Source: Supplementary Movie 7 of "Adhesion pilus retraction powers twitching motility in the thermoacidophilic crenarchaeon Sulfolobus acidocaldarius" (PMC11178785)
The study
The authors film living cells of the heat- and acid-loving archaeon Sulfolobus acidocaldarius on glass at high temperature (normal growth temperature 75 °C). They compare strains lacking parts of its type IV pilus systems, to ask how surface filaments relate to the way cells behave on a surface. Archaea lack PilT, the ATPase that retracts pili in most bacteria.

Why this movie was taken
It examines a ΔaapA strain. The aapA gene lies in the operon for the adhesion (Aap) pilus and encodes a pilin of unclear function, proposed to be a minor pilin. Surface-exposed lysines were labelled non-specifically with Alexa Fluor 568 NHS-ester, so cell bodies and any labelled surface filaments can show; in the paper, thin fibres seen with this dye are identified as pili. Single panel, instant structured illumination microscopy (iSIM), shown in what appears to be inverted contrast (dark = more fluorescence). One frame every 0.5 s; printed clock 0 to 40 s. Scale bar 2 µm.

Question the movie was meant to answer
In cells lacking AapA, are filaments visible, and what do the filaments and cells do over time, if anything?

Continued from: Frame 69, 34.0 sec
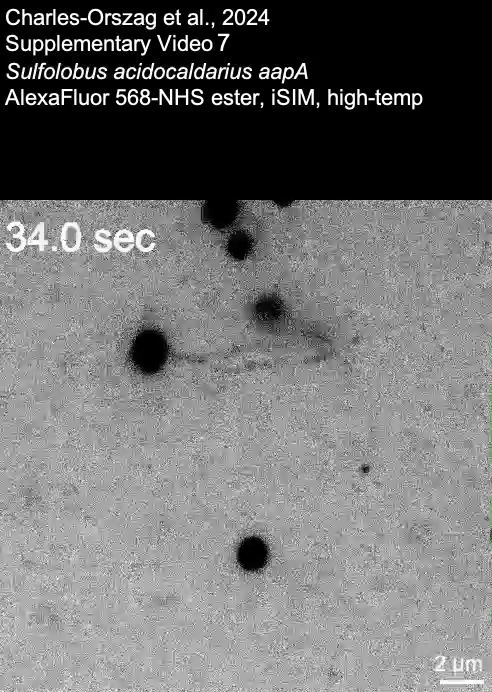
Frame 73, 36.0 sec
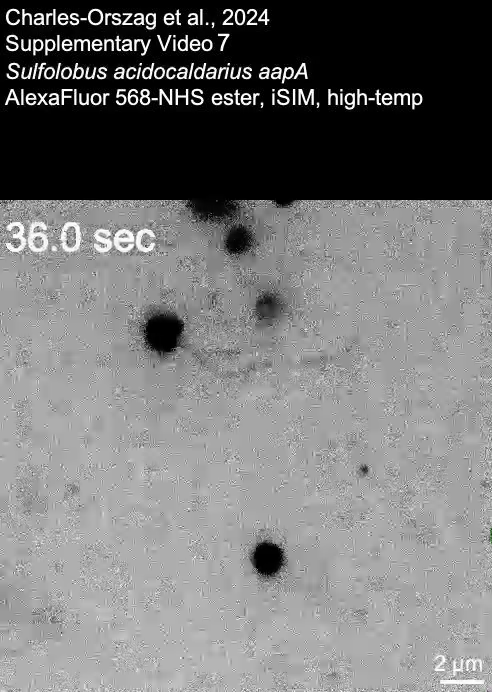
The settled ΔaapA cell begins to move toward its filament's far end while the visible filament goes slack. The cell shifts about 1 µm, half of it between 34.5 and 35.0 s, partly across the fibre, and ends about 0.7 µm closer to the far end, at roughly 0.3 µm/s. The fibre leaves the cell edge at 34.5 s, then stays bowed along almost the same path on the glass, still about 8 µm long at 35.5 s. That bend suggests slack, not a taut shortening line, so if a pilus pulls this cell it is probably another one. A gap of under a micrometre separates cell and fibre from 35.0 s, so that stretch may have lifted out of focus or detached. Later fading coincides with smoothing of the background.

A shorter strand lies alongside and could be that second pilus, but the slanting link to the single cell is gone by 34.5 s, so I no longer favour a shared tether. The single cell dims and recovers repeatedly, probably rocking vertically.

The larger upper cell swings about 1.5 µm around its steady neighbour, then back over 2 µm by 36.0 s. The travelling cell continues along its line at about 0.4 µm/s.

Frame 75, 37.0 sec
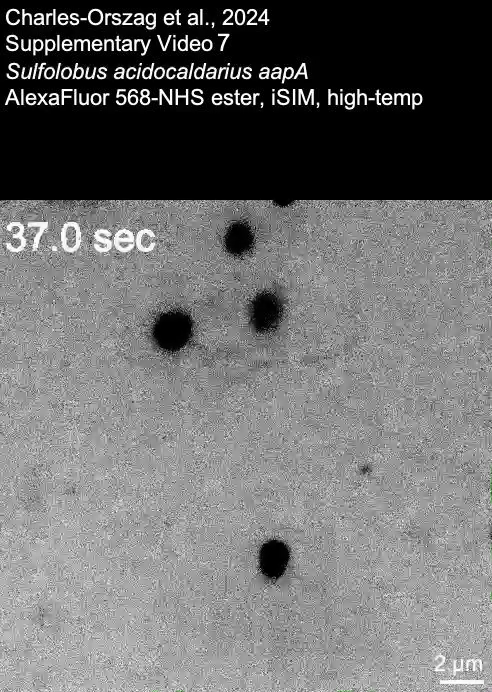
A large ΔaapA cell body leaves the upper cluster. Blurred and clipped by the field edge at 36.0 s, it moves about 3 µm along that edge in half a second, and only faint haze, farther along, remains by 37.0 s. Such speed fits loss of a tether followed by swimming or drift, not pivoting. Only the smaller neighbour is left in place, so this was probably the larger upper cell, and its 2 µm swing at 36.0 s part of its departure. It goes the way earlier unattached bodies went, opposite to the two travelling cells. The smaller neighbour barely shifts.

The settled cell advances about 0.4 µm toward its filament's far end in two similar steps, continuing its pace. The filament keeps its bowed path, with its far end in place at 36.5 s, then becomes too faint to trace fully. The cell is thus approaching a stationary, slack fibre, which cannot itself be doing the pulling; another pilus or local drag could.

The single cell regains strong label and swings about half a micrometre out and back, supporting vertical rocking. The travelling cell advances only about 0.3 µm, jogging sideways and becoming oval, probably by tilting.

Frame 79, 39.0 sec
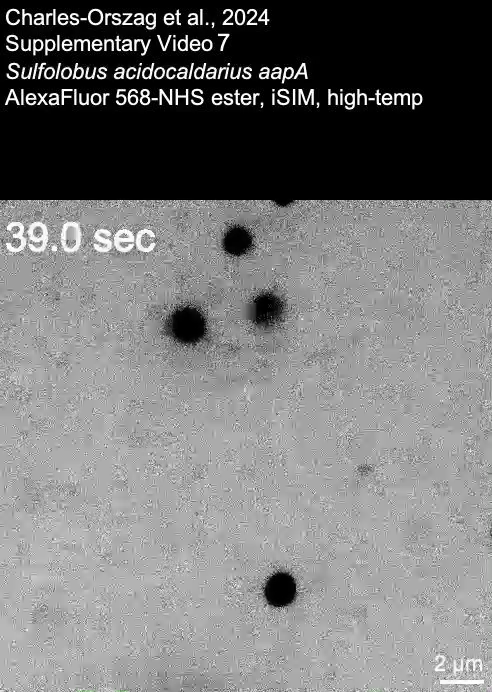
Two ΔaapA cells keep advancing over the glass at similar paces, and one leaves the filament it had followed. The travelling cell covers about 1.4 µm in 2 s. Until 37.0 s it had stayed close to the long filament's line; now it shifts about 0.7 µm sideways in half a second, rounding up, and by 39.0 s is about 1.4 µm off the line, still moving forward at about 0.3 µm/s. A hold may have slipped or another, unseen pilus taken over, but no fibre joins it to the glass to show which.

The settled cell advances about 0.7 µm, fairly evenly, broadly toward its filament's far end. Filament segments lie along nearly the same path through 38.5 s, with no clear shortening; fading at 39.0 s coincides with background smoothing. A steady one-way advance fits rocking on slack poorly. The single cell shifts 0.3 µm, returns and dims, again suggesting vertical rocking.

A strongly labelled rim at the field edge near the steady upper cell has been there since 0 s beside the larger cell, so it is a different cell held just outside, and the larger upper cell has left.

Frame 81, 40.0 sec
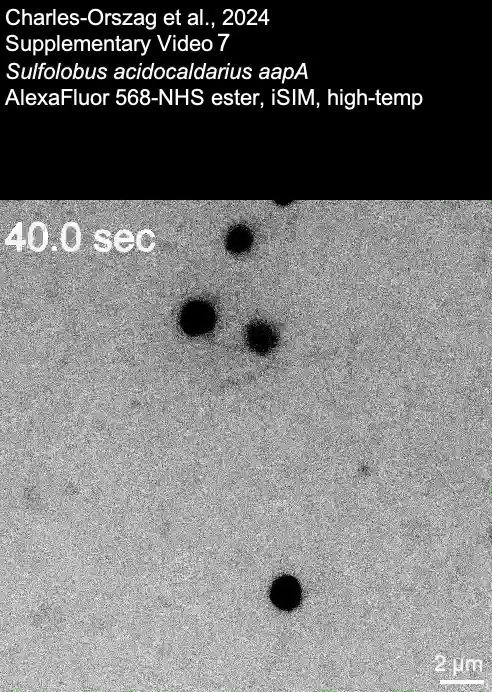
The ΔaapA cells are still moving as the movie ends, some rocking in place and two travelling. The single cell swings about 1.3 µm across the fibre's line, away from the steady upper cell, and regains some label by 40.0 s. That is a swing on a flexible tether with vertical rocking. The settled cell shifts about 0.6 µm in two even steps, partly toward its filament's far end, and is briefly oval, probably from tilting. Faint fibre segments reappear near their old path as fine detail returns, so the fade at 39.0 s was not retraction.

The travelling cell advances about 0.3 µm in 1 s, keeping its forward pace and ending about 1.5 µm to one side of the long filament's line. It has now travelled one way for about 27 s, most of it along that filament and against the direction in which unattached bodies passed. Thermal jiggling or a common current fits this poorly; a pull by a pilus fits best.

Overall, cells without AapA still carry or lie beside fibres, probably pili, and still move. Retraction is the best explanation for the long travel, but no free fibre end was seen to shorten, so it is inferred and not shown directly.

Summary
*Sulfolobus acidocaldarius* assembles pili from membrane pilins and can hold and pull on surfaces with them. In other work ΔaapA cells still assemble Aap pili, which are built of AapB alone (PMC11178815), and the probable pili lying on the glass here from 0 s fit that. The small upper cell stayed within about 0.3 µm while its larger partner pivoted around it until it left at 36-37 s. The single cell rocked and dimmed repeatedly, yet ended near where it began. The distant pair parted at 10.5-12.5 s, and one cell was gone by 13.0 s. The other advanced from about 10 s to the end, at a nearly constant 0.33-0.38 µm/s from 13 to 37 s, along the line of the long filament present at 0 s. A second cell settled near 33 s with a fibre reaching it, then advanced about 2 µm at a similar pace.

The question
The movie answers this in part. Filaments are visible without AapA: two at 0 s, and the best cell-fibre link at 33.5-34.0 s, where the near end moved with the cell. Their identity as pili rests on the paper's dye assignment. Cells pivot, rock, detach, settle and travel. The traveller stayed within about half a micrometre of its fibre's line from 20 to 37 s while the visible fibre kept its place on the glass. That is what a stuck-down pilus reeled in at the cell would look like. Its pace matches a cell in the paper's single-retraction movie, whose only type IV pili are Aap, which moves at about 0.3 µm/s with similar wobble. So pilus retraction without AapA is likely, probably with AapE as the motor, since a single ATPase can both extend and retract the bacterial Tad pilus (PMC12019362). It is not shown directly: the fibre has gaps, fades along its whole length, and could simply be covered by the cell. The settled cell's visible fibre bowed instead of tightening, so that fibre was not pulling it. How much losing AapA matters cannot be judged from two travellers in one field; others report reduced twitching in AapA-deficient cells (PMC11178815).

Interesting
1. The traveller's sideways wobble fell from about 0.4 µm (13-20 s) to about 0.1 µm (after 20 s) while its forward pace barely changed. A shortening tether would do this; closer contact with the glass could too. At 37.0-37.5 s it left the filament's line and kept going, perhaps as one hold slipped and another took over. Brighter pilus labelling, and the same measurement in cells lacking Aap, would test it.

2. Unattached bodies near 6, 19 and 36 s all crossed the field one way, while the two travelling cells moved the opposite way. A current alone therefore explains the travel poorly. Directional travel by itself is not proof of pili, because in the paper's tracking movie some ΔaapB cells also travel along roughly parallel paths. Tracer beads in the same field would separate pull from drift.

3. The distant pair lengthened as one cell began to advance along the filament, then parted abruptly. The pull may have broken a weak contact or the last bridge of a late division. I am unsure which. Membrane and DNA dyes with an ESCRT-III (CdvB) marker would distinguish them.

